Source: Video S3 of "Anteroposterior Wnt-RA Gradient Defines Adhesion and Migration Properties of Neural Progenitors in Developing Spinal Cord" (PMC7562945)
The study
The authors grow neural progenitor cells (NPCs) from different head-to-tail levels of the mouse embryonic neural tube, compare how they adhere and migrate, and test what Wnt and retinoic acid signalling do to this behaviour.

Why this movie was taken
It is part of the drug tests on migration. NPCs from the brachial level (mouse embryos, about E12) were pre-treated for 4 days with Chiron (CHIR99021), a drug that activates Wnt/β-catenin signalling. A cell-free gap was then scratched in the cell layer and filmed. It is a single panel in transmitted light, with no fluorescent marker; untreated cells are not shown alongside. Juli stage imaging system, 10× objective, 37°C, 5% CO2. The stated schedule is one image every 10 min for 24 h, but the file has only about 36 frames, so the real interval between frames is uncertain. No clock, label or scale bar is visible in the first and last frames.

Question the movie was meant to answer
How do individual brachial NPCs pre-treated with Chiron move after the scratch, and how do they relate to their neighbours as they do so?

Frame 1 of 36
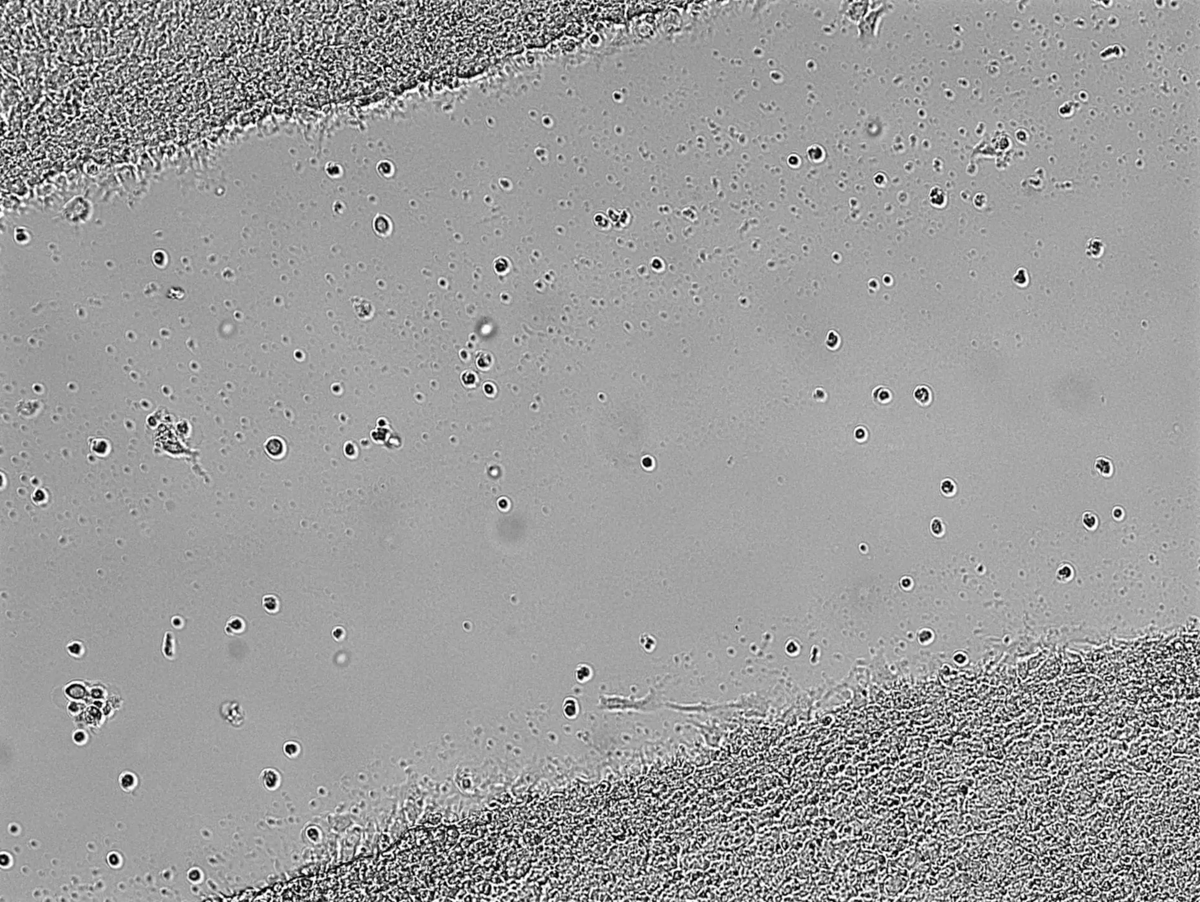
The system is two dense sheets of brachial neural progenitors facing each other across a scratched strip of bare substrate. In other work, such progenitors hold their neighbours through cadherin junctions, whose cytoplasmic partner is β-catenin, and grip the substrate through integrins. Losing neighbours on one side usually prompts edge cells to polarise and push actin-driven protrusions into the space. Chiron inhibits GSK3, so four days of pre-treatment should have stabilised β-catenin and changed Wnt target genes; GSK3 inhibition can also affect microtubules and adhesion more directly. The test is whether these cells advance as a connected sheet, trail one another in chains or leave singly.

The gap is still wide open, and the cells behind both margins are packed too tightly for their outlines to be resolved. Edge cells already show a fringe of short, thin projections, probably early protrusions, though some may be strands torn by the scratch. Just ahead of the lower sheet, one or two elongated, flattened cells lie roughly along the margin, with a thin process running back toward it, so a leading cell may still be tethered to its neighbours. Most rounded bodies in the gap are probably detached or dying cells and fragments; a few spread remnants look still attached. A single frame cannot show who is moving.

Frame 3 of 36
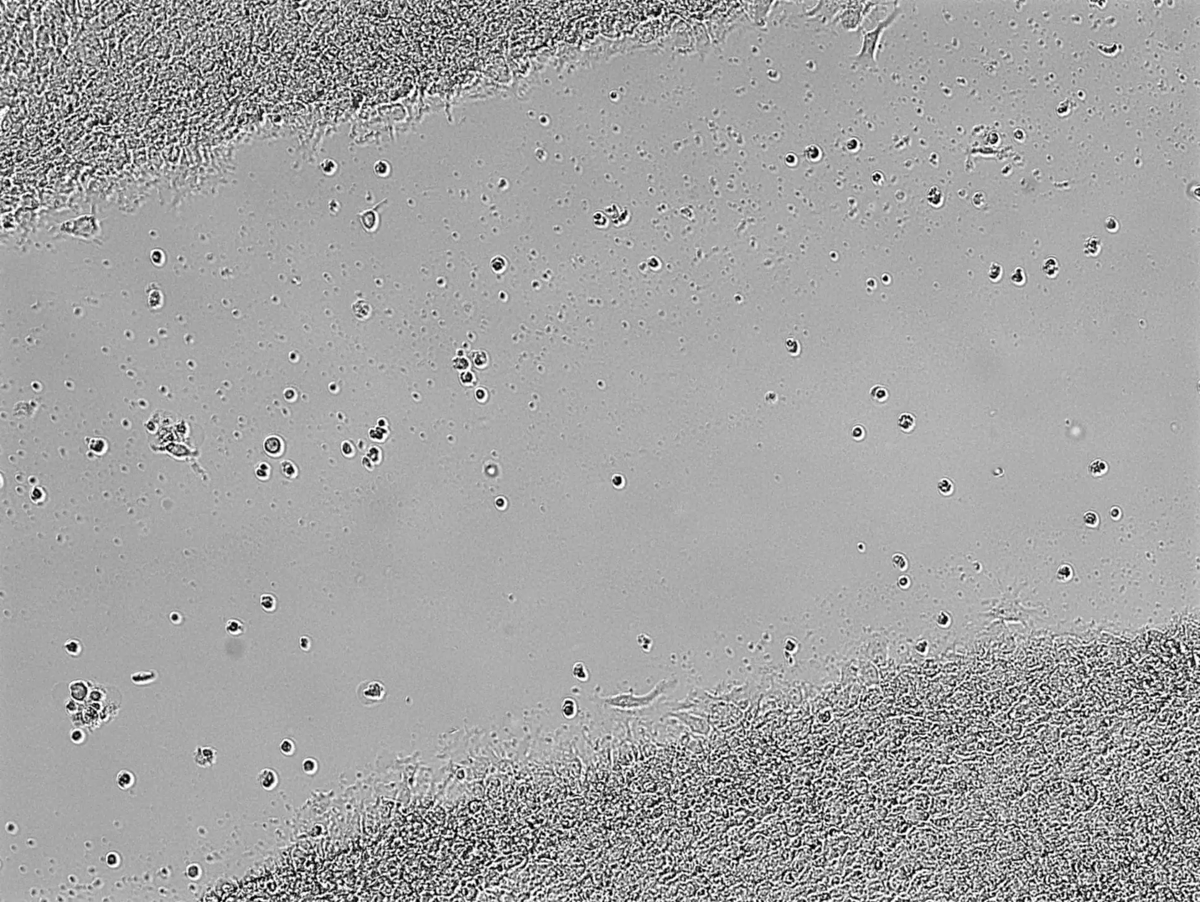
Both sheets have begun to move in, and they do so mainly as continuous fronts. The short fringe of frame 1 has become a broader band of thin processes and flattened cells along much of each margin, with the crowded cells close behind. Edge cells are probably extending actin-rich protrusions and gripping the substrate while still held to the cells behind, though junctions cannot be seen here.

The elongated cell ahead of the lower sheet has barely travelled. The process between it and the margin shortened and is no longer visible, while the cell became a smoother spindle. The link has probably retracted or detached, so this cell now looks separate, but it is not striding away.

At least two of the rounded bodies near the upper sheet are living cells. One, just off the margin, has flattened into an angular cell, and another has put out a thin process, so some isolated cells are gripping the substrate again rather than dying. Without untreated cells, none of this can be credited to Chiron.

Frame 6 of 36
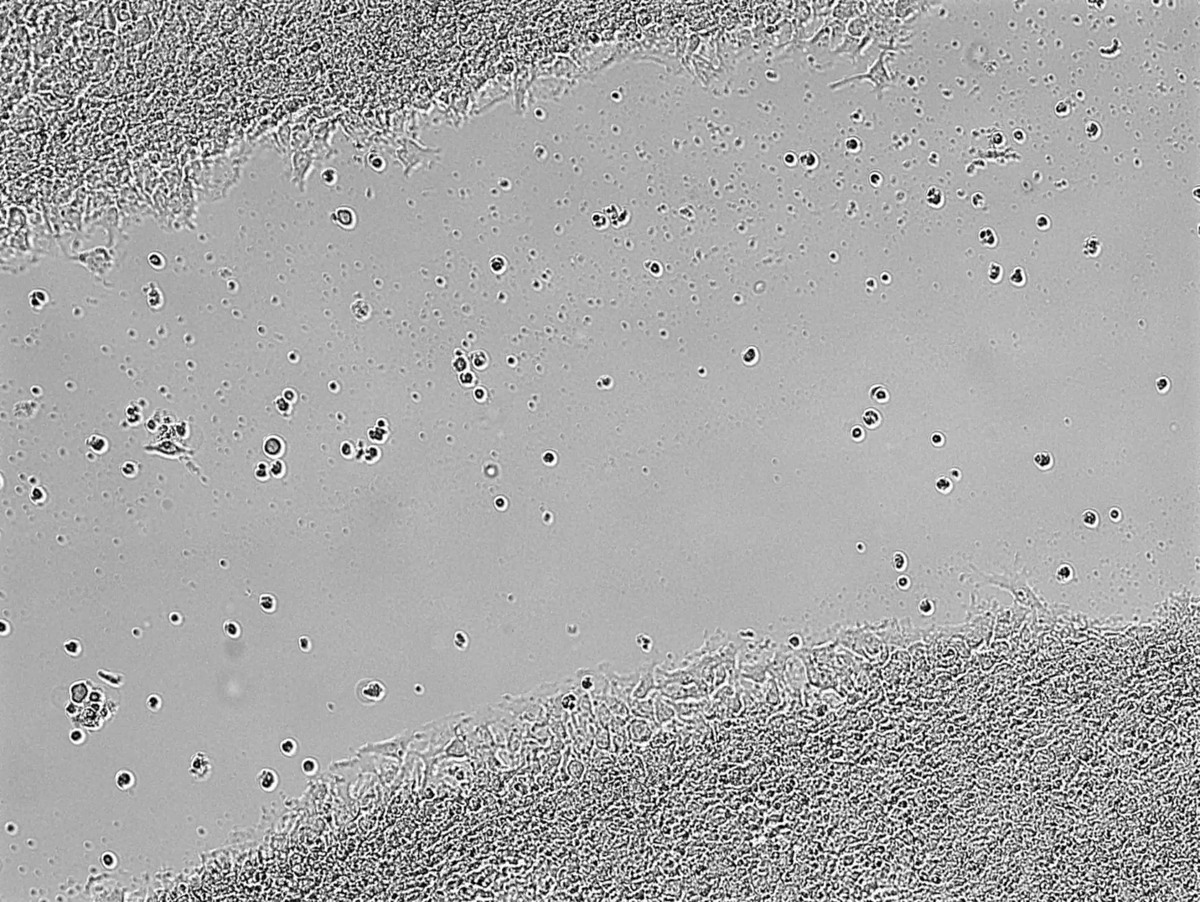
The lower sheet advances as a connected front, and its edge cells do most of the work by flattening. Along its middle stretch, a band of broad, thin cells with touching outlines now extends well beyond the crowded zone, which has followed much less. Cells released from crowding are probably spreading by lamellipodial actin and new substrate grip, with junctions holding them side by side.

The spindle-shaped cell ahead of this sheet did not escape: the front reached it and it merged into the margin, so its apparent separation was temporary.

The upper margin is more ragged, with pointed cells projecting but still joined at their bases. A branched cell at its far end extends processes in several directions while staying close to the sheet.

The two re-spreading cells have parted in behaviour. The angular one stays flattened just ahead of the upper margin and moves outward with it. The one with a process rounded up, extended again and is now round, shifting only slightly toward the sheet; it seems to be probing without firm grip.

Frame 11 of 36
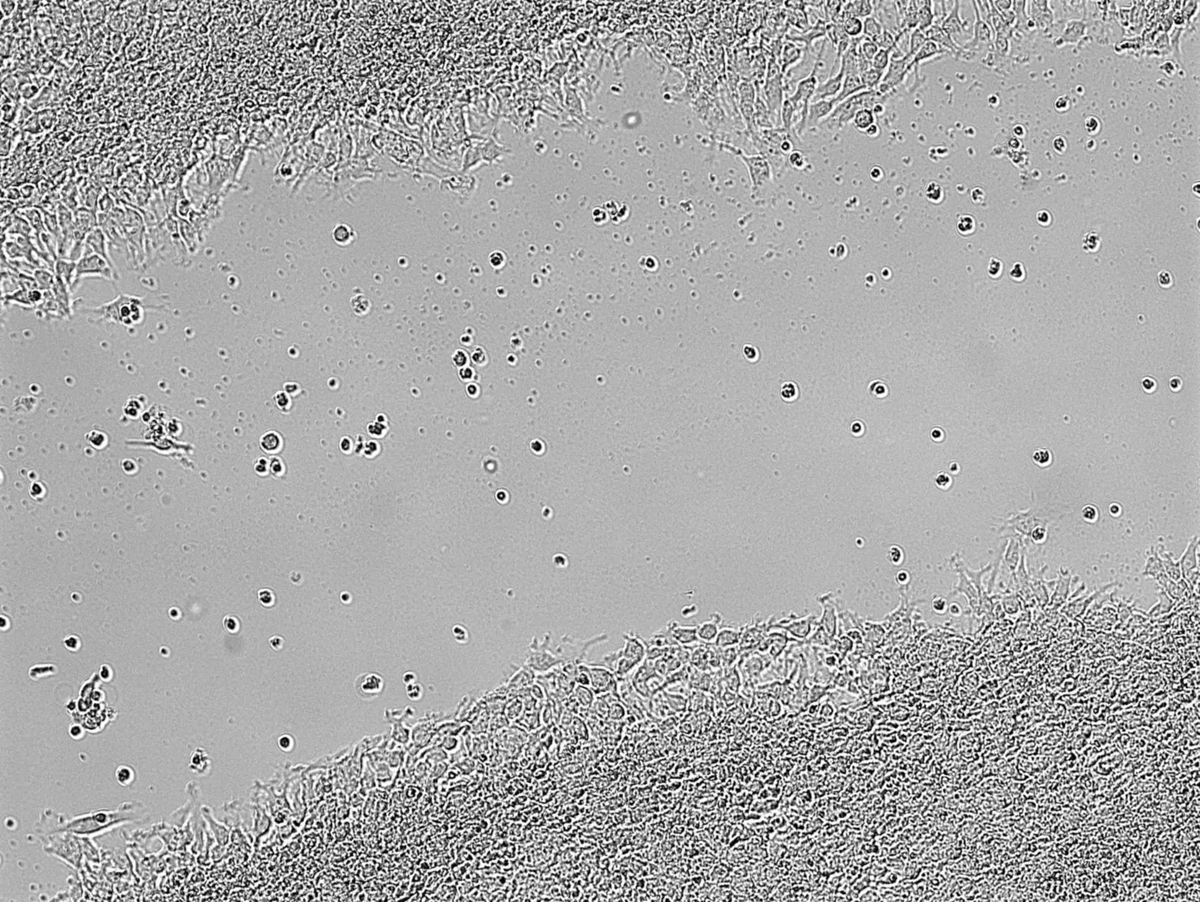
The two sheets are still closing as connected fronts, but their edges now advance differently. Along its middle stretch, the lower sheet gains only a little ground. Edge cells there first held a thin, smooth rim, then oval cell bodies moved up to the margin, which now bears only scattered protrusions. Spreading came first, with cell bodies probably following under traction and contractility. Followers do not fill in everywhere: just behind this rim, stretched cells span a thinly covered, almost clear patch.

The upper sheet advances farther, especially in its formerly ragged part, where elongated cells form a loose network with gaps but keep contacts at their ends and sides. The branched cell has been taken into this group. Leaders at both margins remain joined to or just ahead of their neighbours.

Isolated cells differ. A spindle in the gap reshapes but hardly travels. The angular cell ahead of the upper margin crawls outward by about two cell widths and now carries about three dark rounded bodies where it had none, while extending fine processes. It may be binding or engulfing dying cells, so it could be a phagocytic cell rather than a typical progenitor.

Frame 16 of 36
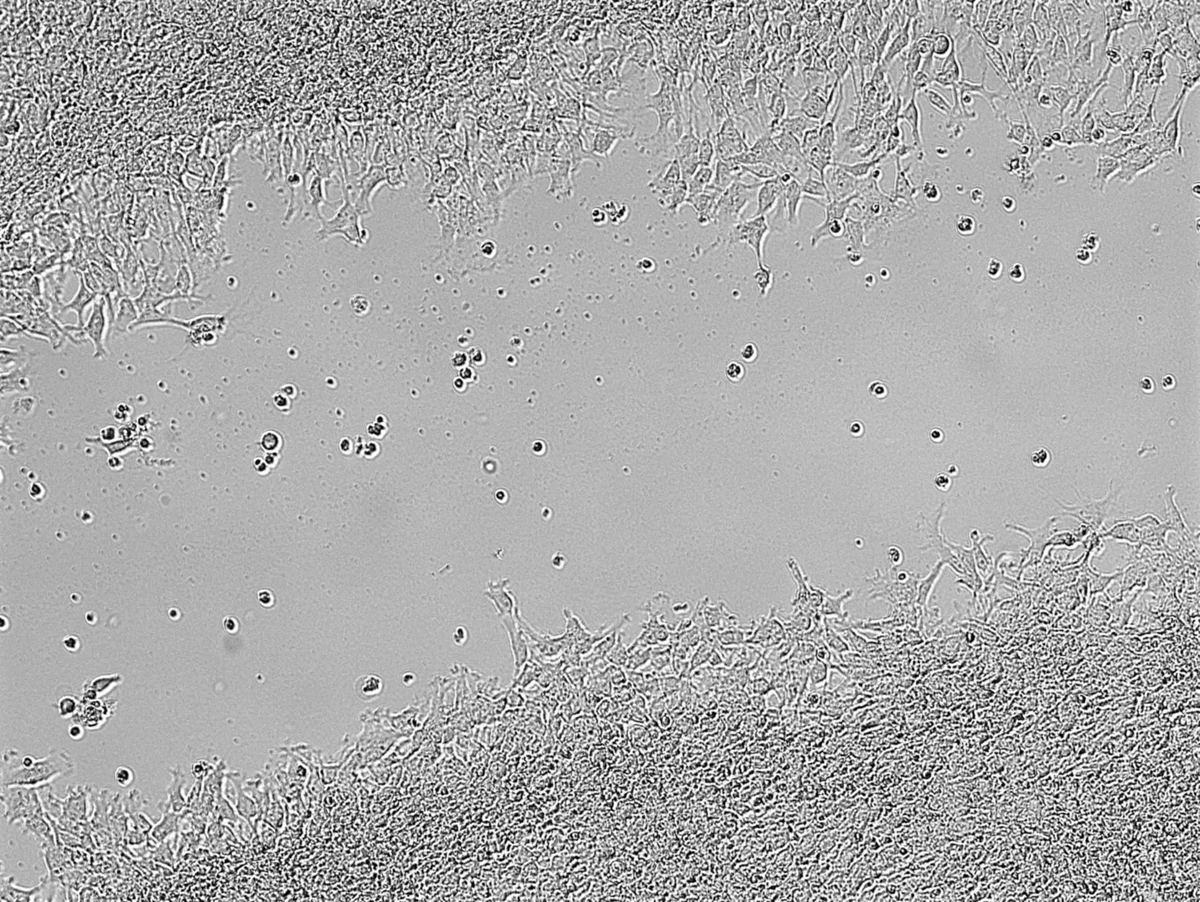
The cells now advance by loosening from one another without parting. The upper sheet gains most: its loose network pushes well into the gap and fills with elongated cells touching at ends and sides, while the crowded zone behind recedes slightly. Cells are probably crawling out of the crowd by traction; any contribution from division cannot be judged. At one tip of this network, a small cell is now held to the leader behind it only by a thin stalk.

In the lower sheet, some leaders draw out into branched cells and a short column a few cells long. Toward one end, they link over bare pockets. Behind the middle of the front, stretched cells still spanned a clear pocket that then filled as cells moved in. Such flexible contacts probably let cells pull individually yet stay coupled.

The angular cell laden with rounded bodies crawls about three cell widths along the upper margin, and a long process now connects it with the sheet. It was not a leader drawn out of that sheet: it has been separate from, or only finely in contact with, the margin since early on. The isolated spindle in the gap still hardly travels, and the front is now almost on it. Collective movement is visible, but Chiron's part in it is not.

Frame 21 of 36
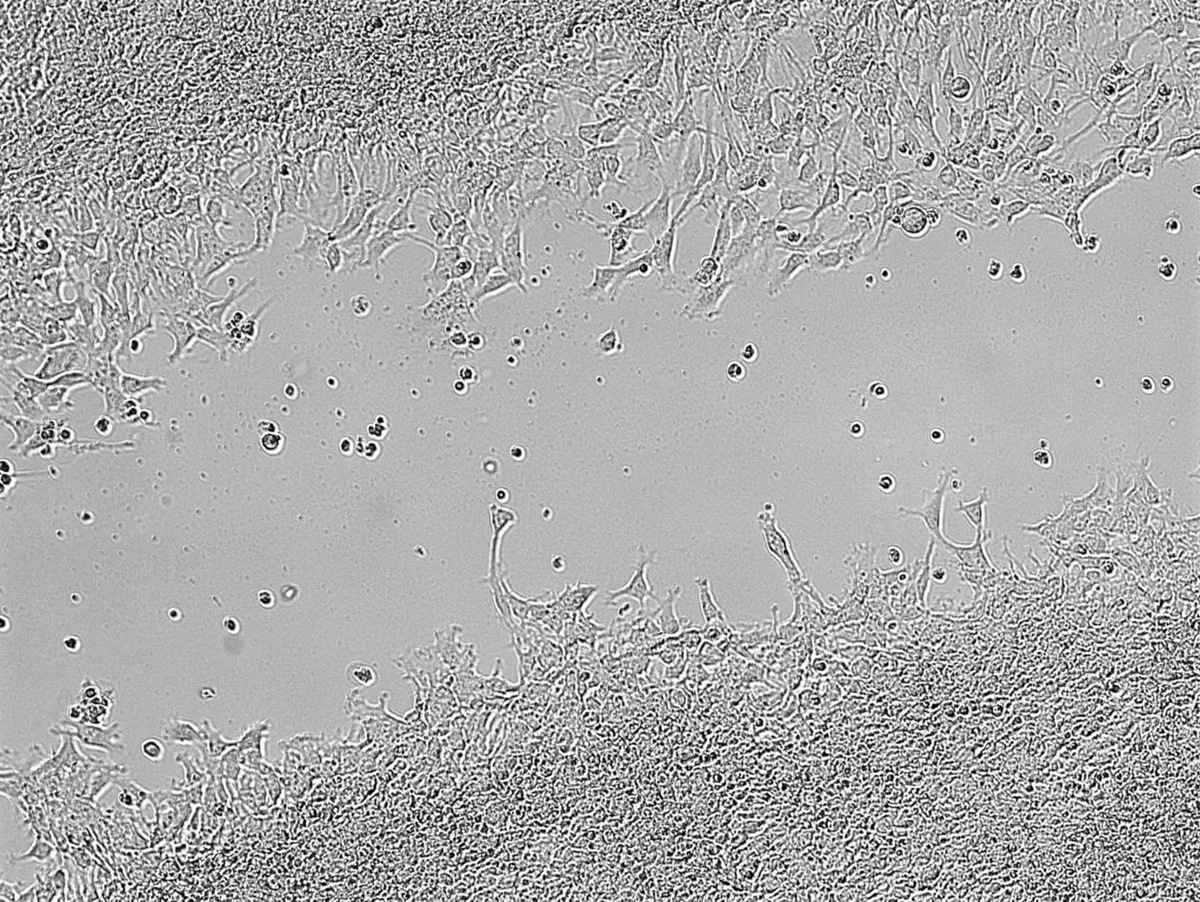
The progenitors still move mainly as a linked population, but their links now stretch, break and sometimes re-form. The upper sheet advances most: its elongated cells push forward in strands, and the deep notch in its margin fills from the flanks. The lower sheet gains less; two of its leaders pull out ahead while staying joined, one by a long, thin stalk, the other by a narrow column. Leader traction probably outpaces followers still held in the crowd.

At the upper front, one link fails outright. The small cell on a thin stalk is free one frame later, then travels alone along the margin for at least five cell widths, round to angular with only short projections. Debris nearby stays in place, so this is crawling rather than drift. A single cell can therefore migrate without neighbours, although most do not.

The cell laden with rounded bodies lost its tether to the upper sheet early, extended fine projections in several directions, made little net progress, and was then met by the sheet. The front has also reached the long-stalled spindle. At the upper edge, a flattened cell has rounded up into a large sphere between its neighbours, preparing to divide or beginning to die. Nothing here ties the balance of linked and single movement to Chiron.

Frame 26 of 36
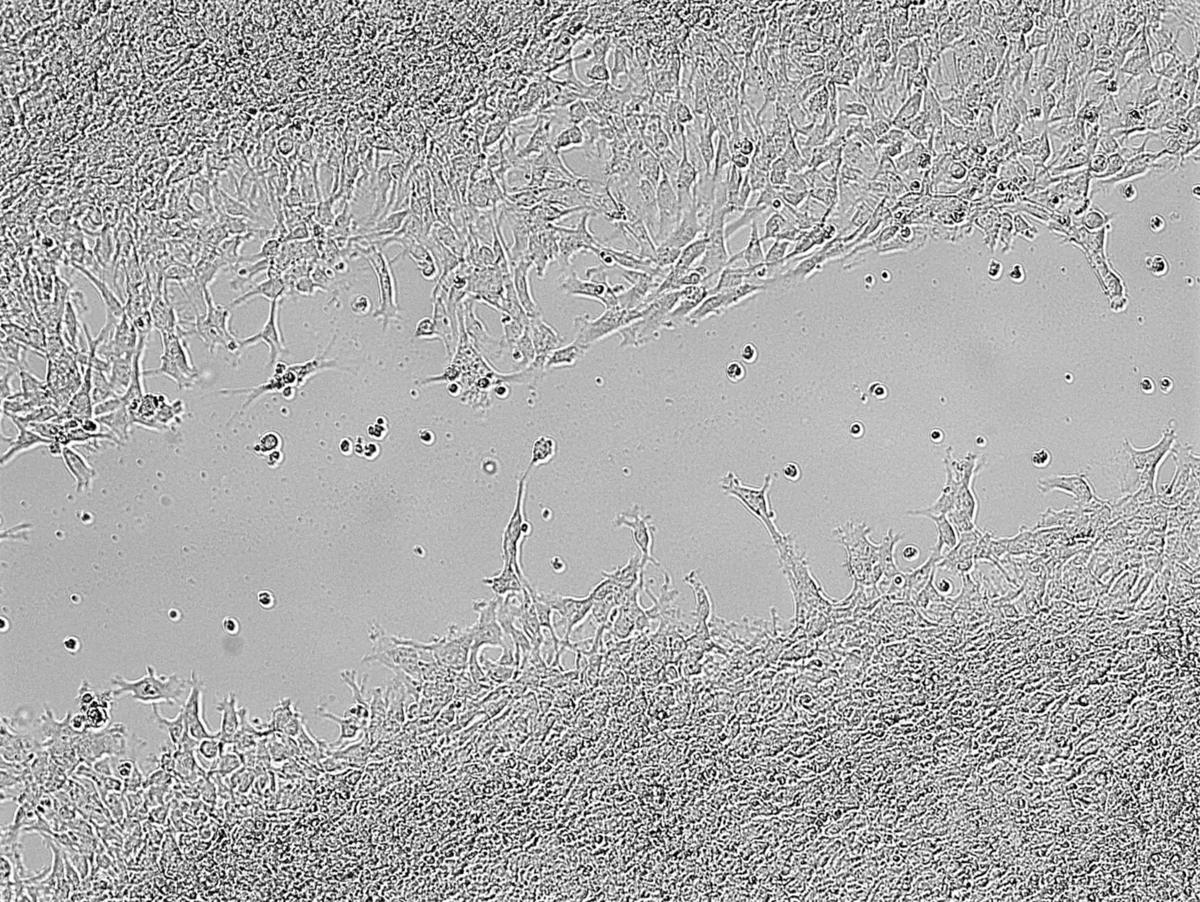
The progenitors keep exploring as linked chains, while one stretch of the upper front stops pushing straight ahead. There, elongated cells that had pointed into the gap have turned to lie side by side along the margin, smoothing its edge. Cells are probably aligning with their neighbours under shared tension, though a contractile actin cable cannot be seen. Beyond this stretch, a short column pulls forward from the same sheet.

In the lower sheet, most of the front barely advances, but the stalked leader moves farther out and becomes rounder, with an elongated cell now lying in the strand behind it. Cells are probably following the leader's path.

The small angular cell that had travelled alone was met by the upper front and joined it. Meanwhile, the cell laden with rounded bodies pulls off that sheet again and crawls along the margin, with a branched leader stretching close behind. The edge cell that had rounded up stays spherical, then breaks into a cluster of blebs; blebbing death fits, though division is not excluded. Separation thus remains occasional, and its dependence on Chiron is untested here.

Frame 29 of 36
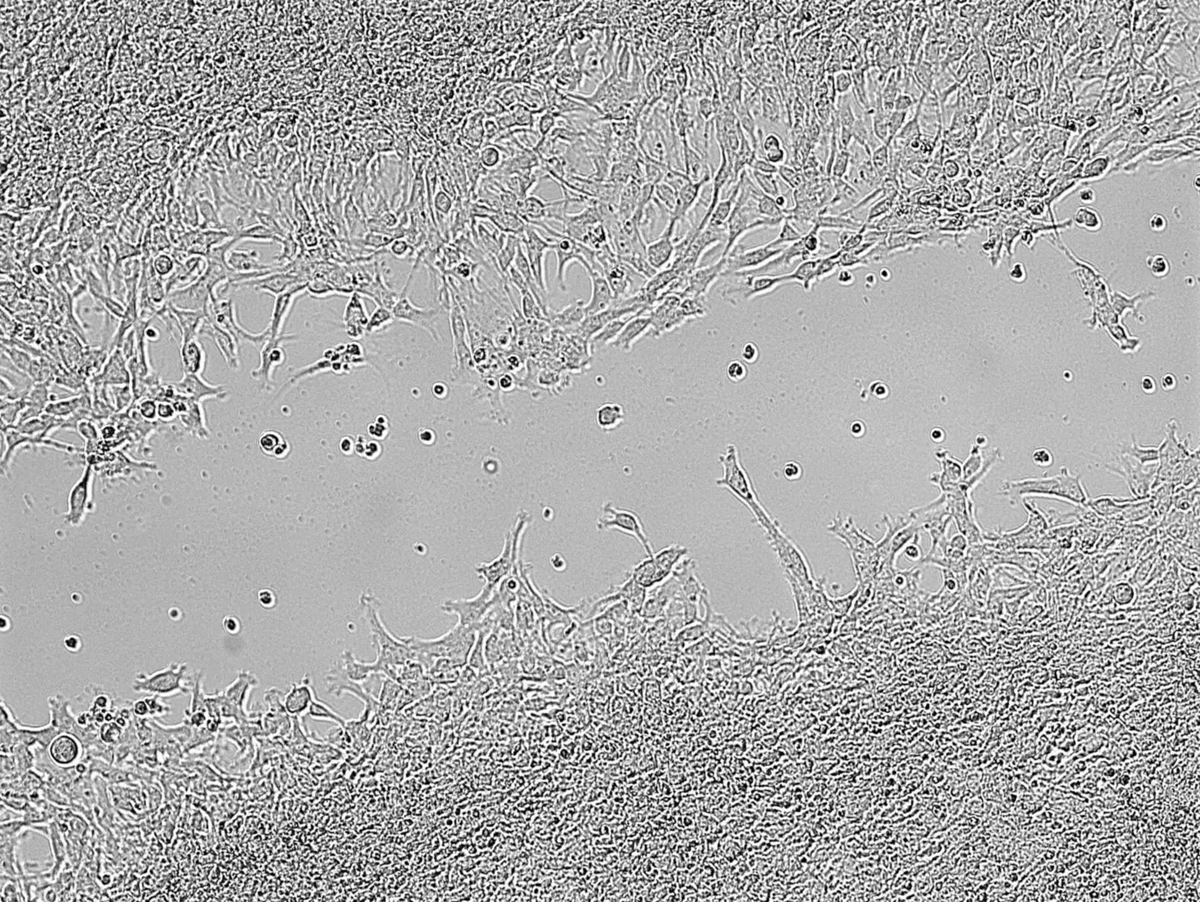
The progenitors' links are being tested by tension, and here one gives way. The stalked leader of the lower sheet, already rounded, separates from its strand, which then draws back into a shorter, branched leader still joined to the sheet. The strand was therefore probably under tension, held out by the leader's grip. The freed cell stays round with short projections and moves both toward the upper sheet and along the gap; debris beside it stays put, so it is probably crawling. I read that strand as cells following a path, but it did not continue outward once the leader let go.

Other links hold: a neighbouring column lengthens modestly, and on the upper sheet a column thins to a fine tether as the cells at its tip branch. A lower-edge cell rounds up, then re-spreads beside the sheet, so rounding need not mean departure.

The cell laden with rounded bodies keeps moving alone along the upper margin, whose aligned stretch barely advances. Separation clearly happens, but linked movement still dominates.

